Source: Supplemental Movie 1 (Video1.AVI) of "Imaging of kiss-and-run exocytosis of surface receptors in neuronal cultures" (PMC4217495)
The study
The authors use live-cell TIRF microscopy, which lights only a thin layer next to the coverslip, to study how transmembrane receptors are delivered to the surface of dissociated rat hippocampal and striatal neurons. They compare several receptors, culture ages and treatments.

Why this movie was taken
It is part of the basic description of receptor delivery. A hippocampal neuron, more than 15 days in vitro, was transfected with the transferrin receptor carrying the pH-sensitive GFP superecliptic pHluorin on its extracellular side (TfR-SEP). SEP is dim in acidic vesicles and bright at the neutral pH outside the cell, so the signal mainly reports receptor exposed to the outside. No drug or stimulus is mentioned for this movie. One greyscale panel, imaged at 10 Hz at 37°C; 440 frames, with a clock in seconds at top left running from 0 to 43 s. No scale bar is visible.

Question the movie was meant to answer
Does TfR-SEP fluorescence at the neuron's surface change over time, and if so where, how fast and for how long?

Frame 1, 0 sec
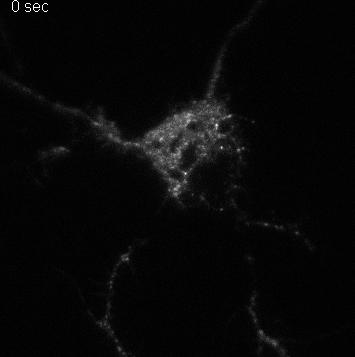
This mature hippocampal neuron keeps its transferrin receptor in constant circulation. From other work, the receptor carries iron-loaded transferrin in through clathrin-coated pits, releases the iron in acidic endosomes, and returns to the plasma membrane in recycling vesicles that fuse by SNARE-driven exocytosis. SEP sits on the receptor's extracellular side, so it faces the acidic lumen of those vesicles and stays dim until a fusion pore opens and the pH rises. Each delivery should therefore appear as a sudden local brightening, which then fades as receptors diffuse away, are re-internalised, or are re-acidified if the pore recloses. The experiment asks whether an unstimulated neuron does this spontaneously, and where and for how long.

At time zero the neuron already displays a standing pool of surface receptor: the soma's underside and several neurites are outlined by TfR-SEP. The darker patches within the soma are probably places where the membrane arches away from the coverslip, out of the TIRF layer, rather than membrane lacking receptor. The receptor is also unevenly distributed, with small bright puncta on the soma, along its edge and in the thin processes. These could be receptors clustered in clathrin-coated structures, membrane folds, or recent deliveries; a single frame cannot separate them.

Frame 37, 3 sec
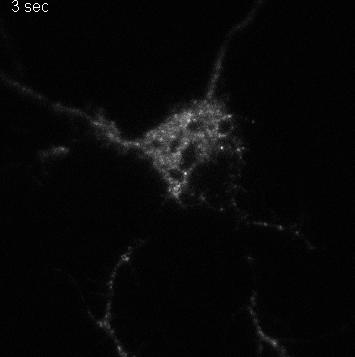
The neuron probably makes two small receptor deliveries here, while receptor leaves an older hotspot. About 2.6 s in, a compact TfR-SEP spot switches on within 0.1 s between the small upper dark patch and the round gap at the soma's edge. About 0.6 s later a similar spot appears near the narrow dark patch. Each loses most of its bright centre within 0.3–0.5 s, while the membrane around it brightens and the local total holds. Receptors diffusing out of a fused vesicle would do this; pore reclosure or re-internalisation would lower the total instead.

The older punctum beside the round gap holds for a little over two seconds, then loses most of its excess over about 1.3 s. The membrane just around it brightens slightly at first, so some receptor probably spreads sideways, though internalisation may remove some too. It may be a delivery that began before recording. Two equally compact puncta nearby, one just outside the soma's bright footprint and one at its lower margin, persist, so the loss is local rather than bleaching or a focus shift.

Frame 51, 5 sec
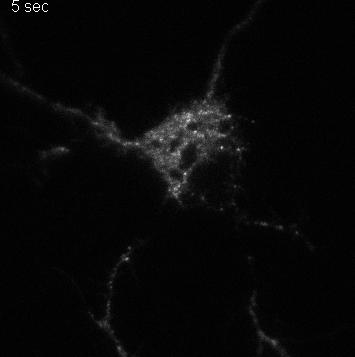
The neuron has now probably opened a vesicle that keeps hold of most of its receptor, again without any stimulus. A compact TfR-SEP punctum switches on in the middle of the soma's underside, at the lower margin of the small upper dark patch. It goes from undetectable to among the brightest spots on the cell within about 0.2 s and stays near its peak, in place, for about 0.7 s. It then dims, but at the current frame it still keeps roughly 60% of its peak.

The abrupt onset is what a fusion pore opening would give, as the acidic vesicle lumen neutralises and SEP brightens. Unlike the two small deliveries before it, it gains no spreading halo, and its local total falls as its centre dims. In other recordings of TfR-SEP in dendrites, spots that stay compact for seconds are attributed to kiss-and-run fusion and brief ones to receptor diffusion (PMC10400899). A vesicle held open by its pore, with some re-acidification or slow leak, therefore fits; so does a receptor cluster or a non-acidic carrier arriving in the TIRF layer. The older puncta at the soma's margins persist.

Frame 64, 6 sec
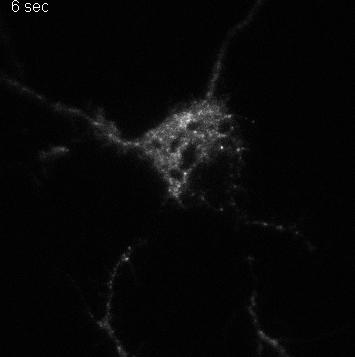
The neuron probably makes three more unstimulated deliveries in the upper part of the soma, and these disperse where the one before stayed put. A TfR-SEP spot near the base of the upper neurite, already rising as the interval begins, peaks within 0.2 s; its centre then drops by more than half in about 0.3–0.4 s while the surrounding membrane brightens and the local total holds. That sequence fits a vesicle fusing and emptying receptor into the plasma membrane. Pore reclosure would dim the spot in place and lower the total. About half a second later a smaller spot at the upper margin of the small dark patch does the same.

In the last two frames a stronger spot appears on the soma's upper edge. Its compact centre lasts only about 0.1 s before it becomes a broader patch with the same total signal, so here receptor leaves the fusion site almost at once.

Farther out, the branch point of the lower-left neurite flashes for about 0.2 s, too briefly to call a delivery. The punctum that opened before remains compact beneath the small dark patch.

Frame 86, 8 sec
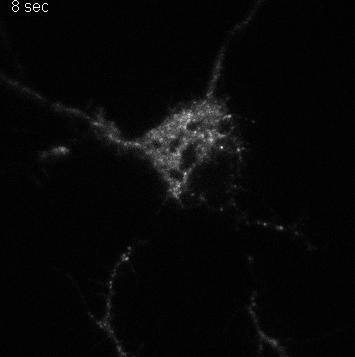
The receptor delivered to the soma's upper edge disperses by diffusion. The centre of the TfR-SEP patch falls to about a fifth of its excess within roughly 0.7 s, yet the signal summed over the patch and its surroundings still holds about four-fifths of its peak. A membrane moving back from the coverslip, or receptors being re-internalised, would lower that sum, so most of the receptor has probably stayed on the surface and spread. The adjacent dark patch keeps its outline.

The neuron then probably delivers receptor at two more sites. In the isolated stretch of process beside the soma, a bright spot appears within 0.1 s at the end nearer the soma, and over about 0.3 s becomes a broader patch without losing total signal, as expected if a fused vesicle releases receptor into a narrow membrane. Delivery is then not confined to the soma. On the soma's side nearest the persistent bright punctum, a patch brightens only in the last 0.2 s, too recently to show its fate.

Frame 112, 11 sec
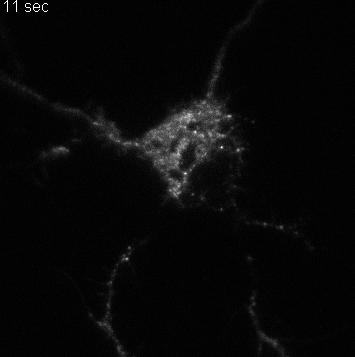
The neuron disperses the receptor it had just placed on the soma's side, and probably delivers more beside the large central dark patch. The side patch is now best read as a delivery: its centre loses half its brightness within about 0.3 s while the membrane around it gains and the local total rises slightly, then declines over the next second. At about 9.7 s a compact TfR-SEP spot appears on the left margin of the large dark patch, and within about 0.3 s becomes diffuse with little loss of total, as fusion and lateral diffusion would give.

In the last few tenths of a second, receptor signal rises more gently along both flanks of the same dark patch. The slower, extended rise may be further delivery, but membrane settling toward the coverslip there fits as well.

The isolated process keeps most of its added signal for the rest of the interval, some three seconds after its delivery, so the receptor stays within that short stretch. The punctum beneath the small upper dark patch, compact since it opened near 4 s, still does not spread. That suits a vesicle or cluster holding its receptor.

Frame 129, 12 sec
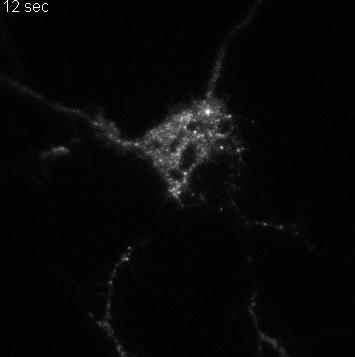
The neuron probably delivers receptor again near the base of the upper neurite, and this is the most conspicuous onset so far. After well over a second in which no new site stands out, a TfR-SEP spot goes from undetectable to the brightest point on the soma within about 0.2 s, with a weaker haze already around it. A compact core plus haze is what one expects if a fusion pore has opened and some receptor has begun to diffuse into the plasma membrane while the rest remains at the site. Because only the onset is visible, the frames cannot yet show whether the vesicle empties fully or recloses.

The site lies in the same region as the delivery seen around 5 s, so fusion may recur there, though two events could fall close together by chance. The persistent puncta, the dark patches and the isolated process change little, so this brightening is local rather than a focus shift.

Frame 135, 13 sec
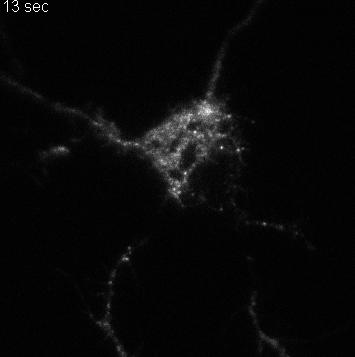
The vesicle that opened near the base of the upper neurite now releases receptor into the plasma membrane, the outcome the last note left open. Its bright TfR-SEP core holds for about 0.4–0.5 s while the haze around it keeps strengthening, and the summed signal of core and haze doubles; by the current frame the core has begun to fall while the haze is still at its strongest. Pore reclosure and re-acidification would dim the core without enlarging the surrounding signal, so release with lateral diffusion fits better. A core that stays full while receptor streams out suggests gradual supply, perhaps through a narrow pore, from a vesicle slow to flatten, or from a second vesicle fusing at the same site.

The neuron probably makes a second, smaller delivery in the soma's lower left flank. A compact spot there doubles its local brightness within 0.1 s, and within 0.2 s its centre drops as the membrane around it brightens with no loss of total. The persistent puncta hold steady, so neither change is a focus shift.

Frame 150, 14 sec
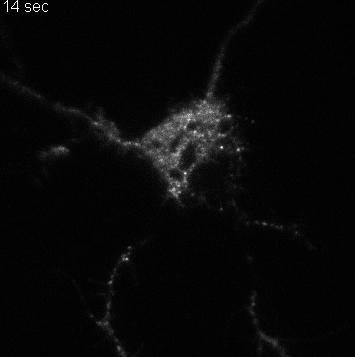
The neuron now spreads the delivered receptor through its standing surface pool. The TfR-SEP patch at the base of the upper neurite loses its bright centre first: by the current frame the centre keeps about a fifth of its peak excess, while the patch and its close surroundings together still hold around two-fifths, and membrane farther out has brightened. The signal does not shrink back to a compact spot. This supports lateral diffusion over pore reclosure: as receptors spread through a larger membrane area, their local density drops although most probably remain on the surface. Re-internalisation of some receptors cannot be excluded.

Only the very first stretch of the neurite brightens slightly, so the frames do not show much receptor entering it. The smaller delivery in the lower left flank also fades into its surroundings within about half a second. In the left part of the soma a spot appears for about 0.2 s near 13.7 s and spreads faintly, perhaps a minor delivery.

The punctum beneath the small upper dark patch stays compact and as bright as before, more than ten seconds after it opened. Puncta at the soma's margins also remain bright, arguing against bleaching or a focus shift.

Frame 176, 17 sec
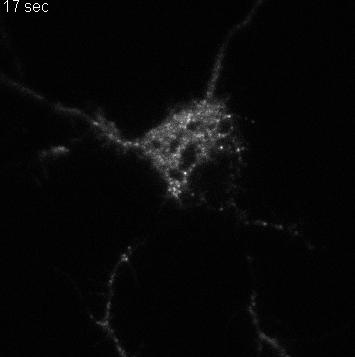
The neuron goes through a quiet spell with no clear new delivery. Near the base of the upper neurite, the leftover TfR-SEP excess keeps thinning over these 2.6 s and no compact spot returns, so the receptor released there continues to merge into the surface pool. Such a pause after several events close together suggests that spontaneous fusion is irregular, although very brief or weak deliveries could go undetected.

The compact punctum beneath the small upper dark patch, held for about 11 s, finally gives up its receptor. Its centre starts to fall near 15.3 s and merges with the surrounding membrane over about two seconds. During the first second the membrane just around it brightens while the local total holds, so receptor probably spreads sideways at first, from a vesicle flattening late or a cluster coming apart. Internalisation alone would not raise the surroundings, though it could remove some of the rest.

The marginal puncta persist, consistent with stable clusters.

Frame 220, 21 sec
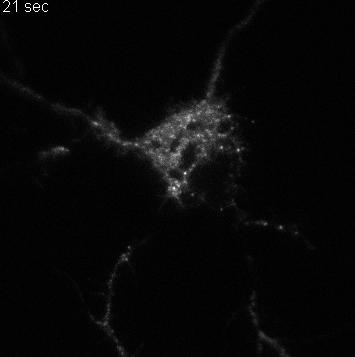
The neuron breaks its quiet spell with one clear, probable delivery beside the large central dark patch. At about 20.5 s a short, slightly elongated TfR-SEP spot switches on at the patch's left margin, away from any older punctum, and peaks within 0.2 s. Its centre falls to about a quarter of the peak over the next 0.4 s while the membrane around it brightens and the local total holds, before that too thins out. Receptor released by fusion and spreading laterally explains this better than pore reclosure or a brief membrane movement. The elongated start may mean a short tubular carrier or two vesicles side by side, but the difference is near the resolution limit.

At the soma's lower tip, individual grains in the bright cluster brighten and dim by modest amounts, one of them near the current frame, without adding signal to their surroundings. That flicker fits receptor clusters or small membrane movements better than fusion. The puncta just outside the soma's bright footprint and at its lower margin remain bright.

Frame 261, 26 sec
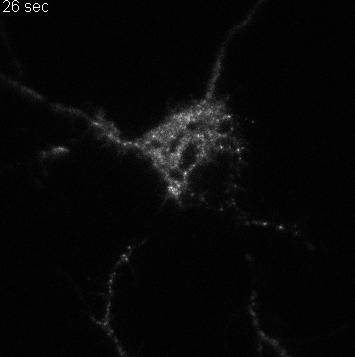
The neuron stays quiet on its soma, then probably delivers receptor into the far part of the left-hand neurite. About 0.4 s before the current frame, TfR-SEP there more than doubles within 0.2 s, already stretched along the neurite, and it lengthens while its total still rises. A vesicle emptying into a narrow membrane would do this; the neighbouring stretches do not change, so a focus shift is unlikely. The soma's earlier brief events show that similarly weak ones could be missed, so the quiet there does not mean that recycling has stopped.

The punctum just outside the soma's bright footprint loses most of its excess in place over a little more than a second, then partly recovers. The membrane around it never brightens, unlike at the deliveries. This cluster may be losing receptor to internalisation and regaining it, or moving slightly away from the coverslip and back. The lower-margin punctum stays compact and steady, so the change is local. Grains at the lower tip keep flickering within a cluster whose overall signal is unchanged, as clustered receptor would.

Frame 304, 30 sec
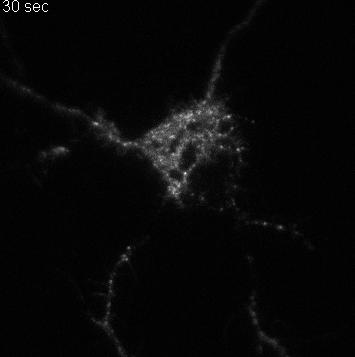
The neuron makes a clear delivery outside the soma, in the lower-left neurite. At about 26.8 s a compact TfR-SEP spot switches on within 0.1 s, several times brighter than the neurite around it. Within about 0.2–0.3 s it turns into a streak along the neurite, and its centre keeps falling over the next half second as the signal spreads to both sides. Vesicle fusion followed by diffusion confined to a narrow membrane explains this; pore reclosure would dim the spot without the streak. The receptor placed earlier in the left-hand neurite fades out along that process.

On the soma no comparable onset appears. Beside the narrow dark patch left of centre, a faint punctum strengthens slowly and modestly, which fits clustering of surface receptor or membrane settling toward the coverslip better than fusion. The punctum just outside the soma's bright footprint recovers fully, peaks near 29 s, then loses about half its excess within about 0.7 s, again without brightening its surroundings. Repeated loss and recovery at one spot suits a cluster exchanging receptor or shifting in depth.

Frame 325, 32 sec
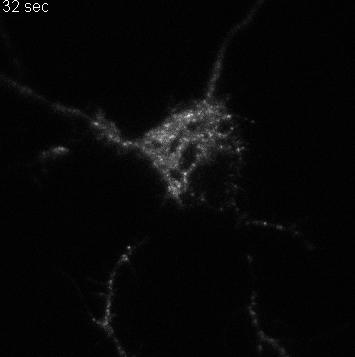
The neuron probably delivers receptor twice, first in the lower-left neurite and then in the left half of the soma. Near 30.8 s a TfR-SEP spot appears in the neurite above its branch point and within about half a second becomes a bright stretch along the process, its total still growing as it lengthens. Most of that gain is still there over a second later, as expected of receptor added to the surface and diluted along one dimension.

In the last 0.3 s, a broad patch brightens between the narrow dark patch and the soma's left corner. No compact core is resolved, but the patch widens from frame to frame while its total grows, and the other parts of the soma do not brighten. Receptor spreading from a fusion fits this best. A slight softening of fine detail across the soma at the same moment probably adds to the haze without explaining a local gain.

At the upper edge, a small spot strengthens gradually through the interval and remains. Its slow rise is unlike the abrupt onsets, so surface receptor clustering or membrane settling toward the coverslip fits at least as well as a small delivery.

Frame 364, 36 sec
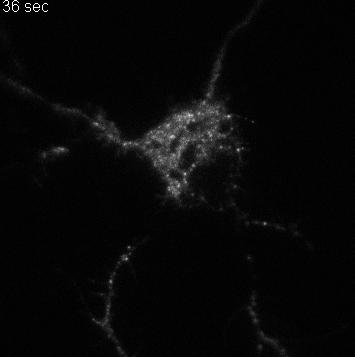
The neuron disperses the receptor placed in the left half of its soma and probably makes another delivery, in the lower-right neurite. The somatic patch fades from its centre outward over about a second while membrane farther out gains a little, and the punctum beside the narrow dark patch stands out again. That outward thinning supports lateral diffusion of delivered receptor.

At about 33.1 s a TfR-SEP spot switches on within 0.1 s in the lower-right neurite, more than doubling the local signal. Its centre halves in about 0.2 s as a streak extends along the process and then fades over the next second, the pattern expected when a vesicle fuses with a narrow membrane. Near 34.5 s a spot at the left margin of the large central dark patch lights for only about 0.2 s before turning faint and diffuse, perhaps a small delivery.

The upper-edge spot stays about as bright as before, so a lasting cluster or close membrane contact explains it better than a delivery. The lower-margin punctum dims slowly, by roughly a tenth to a fifth, without spreading, so that cluster may be losing receptor.

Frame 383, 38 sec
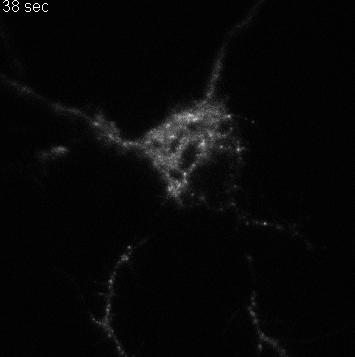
The neuron probably begins two somatic deliveries almost together. Beside the large central dark patch, on the side away from the narrow one, a TfR-SEP spot with a short, hazy extension reaches its brightness within 0.2 s from membrane that looked ordinary. In the same two frames a second spot switches on at the upper margin of the small upper dark patch, next to the long-lived upper-edge band and at nearly the same place as a small delivery near 5.5 s. Both abrupt, local onsets fit fusion pores opening, unlike the slow rises seen at fixed puncta. Two vesicles fusing within 0.1 s may be chance, since nothing else on the cell brightens with them. Only the onsets are visible, so their fates are open.

Elsewhere the soma's fine grain softens over the interval's last one to two seconds and its puncta blur, while the right-hand neurite stays crisp. That is a slight focus change rather than receptor dispersing from clusters, and it would not create two new bright spots.

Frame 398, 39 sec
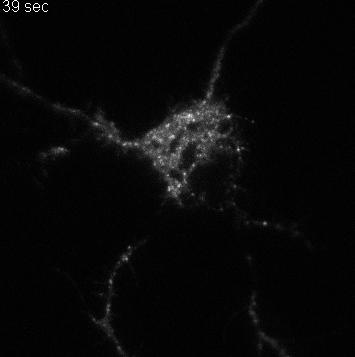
The neuron empties both new sites into its surface pool and makes another probable delivery at its left corner. At the spot beside the large central dark patch, the TfR-SEP centre loses over half its brightness within about 0.3 s while the membrane around it strengthens and the local total rises by more than half; the haze then thins over the next second. Receptor diffusing from a fused vesicle explains this, since reclosure would not add signal around the site. The spot above the small upper dark patch spreads the same way, and about half its excess is gone within half a second. Receptor in the band along the upper edge beside it stays concentrated, as a persistent cluster or close membrane contact would.

At about 38.5 s a bright spot switches on within 0.1 s where the left-hand neurite leaves the soma, and its centre halves within about 0.2 s as it broadens.

Over the last half second fine puncta sharpen together across the soma while the right-hand neurite blurs. That is a shift in focus, not many simultaneous fusions, and it confirms the earlier softening as imaging rather than receptor leaving clusters.

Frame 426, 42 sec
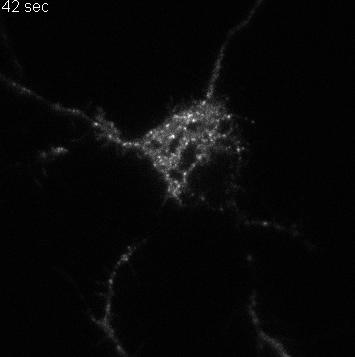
The neuron becomes more active, with probable deliveries in the soma and in two neurites. As the interval begins, a compact TfR-SEP spot appears just below the base of the upper neurite, near the sites used at 5 and 12–13 s, and over about half a second its centre dims while its surroundings gain. Near 40.4 s a spot in the lower-left neurite, beyond the branch point, becomes a streak within about 0.2 s. About 0.3 s later a long stretch of the lower-right neurite lights up within 0.1 s up to the edge of the field and then fades slowly; its fusion site may lie at or beyond the edge. Near 42 s a spot in the soma's lower left flank, at the same place as the small delivery near 13 s, lights within 0.1 s and spreads over about 0.2 s.

Beside the narrow dark patch, the punctum that has come and gone strengthens gradually, by about a fifth, and stays compact. A persistent cluster gaining receptor, or membrane settling toward the coverslip, fits better than fusion. Across the large central dark patch, lower down than the delivery at 38 s, a spot starts to rise only in the current frame.

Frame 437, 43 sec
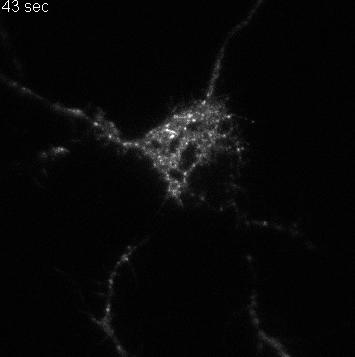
The neuron delivers receptor into the left-hand neurite twice within about 0.2 s, at two separate points. The first TfR-SEP patch is modest and stretches along the process at once. The second, nearer the soma, is the brightest delivery into a neurite so far: it switches on within about 0.2 s, stays near its peak for about 0.3 s, then becomes a dimmer patch drawn out along the neurite by the current frame. Its local total falls much less than its centre, as diffusion confined to a narrow membrane would give; pore reclosure would dim the spot in place.

In the soma, a curved bright line appears over the last two frames, next to the long-lived punctum beside the narrow dark patch. It lights along its whole length at once rather than growing from one end. That suggests a tubular recycling carrier whose lumen has just neutralised through a fusion pore, though a membrane fold touching the coverslip is possible.

The spot across the large dark patch holds for about 0.3 s, then its centre halves while a weak haze forms around it, so a small delivery there is probable.

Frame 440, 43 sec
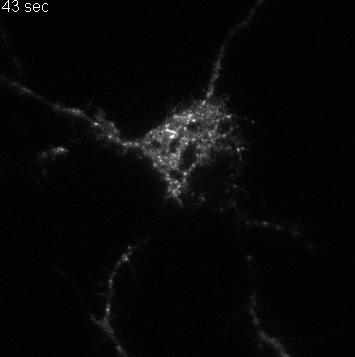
The neuron holds the newly visible curved structure in the soma intact over these last 0.3 s, rather than dispersing its receptor at once. The TfR-SEP line stays narrow, keeps its length and bend, and does not dim, while the membrane beside it brightens only slightly. Compact deliveries elsewhere had often lost about half of their central brightness in this time. This fits a tubular recycling carrier opened through a pore, its receptor draining slowly into the plasma membrane; tubules should probably empty more slowly than small vesicles. A membrane fold touching the coverslip remains possible. The long-lived punctum beside the narrow dark patch was there before the line lit and lies next to the newly bright stretch rather than within it, so a shared carrier is not shown; at this resolution the two could touch or merely overlap.

In the left-hand neurite, the delivered patch goes on fading and spreading without contracting to a spot, consistent with lateral diffusion. The recording ends before the structure in the soma collapses, recloses or empties, so its fate is unknown.

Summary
This unstimulated hippocampal neuron keeps a large TfR-SEP pool on its surface and adds receptor in brief, local deliveries, about 30 probable ones in 44 s, roughly two-thirds in the soma and the rest in neurites. From other work, recycling vesicles carry receptor in an acidic lumen, and fusion neutralises SEP. At most sites the centre then fades while the surrounding membrane brightens, as lateral diffusion predicts. Somatic deliveries come often between about 2.6 and 14 s, sparsely until 38 s (20.5, 32 and perhaps 34.5 s), then often again. Neurite deliveries fill much of that gap (25.7, 26.8, 30.8 and 33.1 s) and recur at 40–43 s. The largest somatic one, at the upper neurite's base, starts at 12.7 s and feeds receptor outward for about half a second. One punctum that opened near 4 s behaved differently, staying compact for about 11 s. Other puncta persist or flicker in place, probably as receptor clusters.

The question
Yes: TfR-SEP fluorescence changes locally and transiently over a surface pool that varies by less than about a tenth. Abrupt events occur across the soma and in the left, lower-left, lower-right and isolated processes. They mostly rise within 0.1–0.2 s; the centre usually halves within about 0.2–0.5 s and the spread signal thins over about 0.5–2 s. Exceptions are the largest event, the 4 s punctum, and the isolated process, which keeps much of its gain for over 20 s. The movie answers where, how fast and how long well for the bright events. It lacks a pH test, weak events may be missed, and focus shifts at about 37–40 s complicate fixed puncta. The last structure's duration is unknown.

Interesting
1. Two modes of release: most spots spread within a second, but the 4 s punctum opened as abruptly and held for about 11 s. In other TfR-SEP recordings long-lived spots are attributed to kiss-and-run (PMC10400899). Moderate confidence that the mode differs, low that it is kiss-and-run, since a cluster or carrier could look similar. Alternating pH 5.5 and 7.4 outside the cell would show whether the pore stays open.

2. The curved structure at 43.5 s lights along its whole length within 0.2 s and does not dim before the end. It may be a tubular recycling carrier opened by a narrow pore; low to moderate confidence, since a membrane fold could look similar. Longer recording with a Rab11 or membrane marker would help.

3. Deliveries recur near the upper neurite's base (5, 12.7 and 39.8 s) and in the lower left flank (13 and 42 s), but about 20 events placed at random on the soma would give similar coincidences. Preferred sites are therefore not shown; longer recordings with a tagged exocyst subunit would test them.

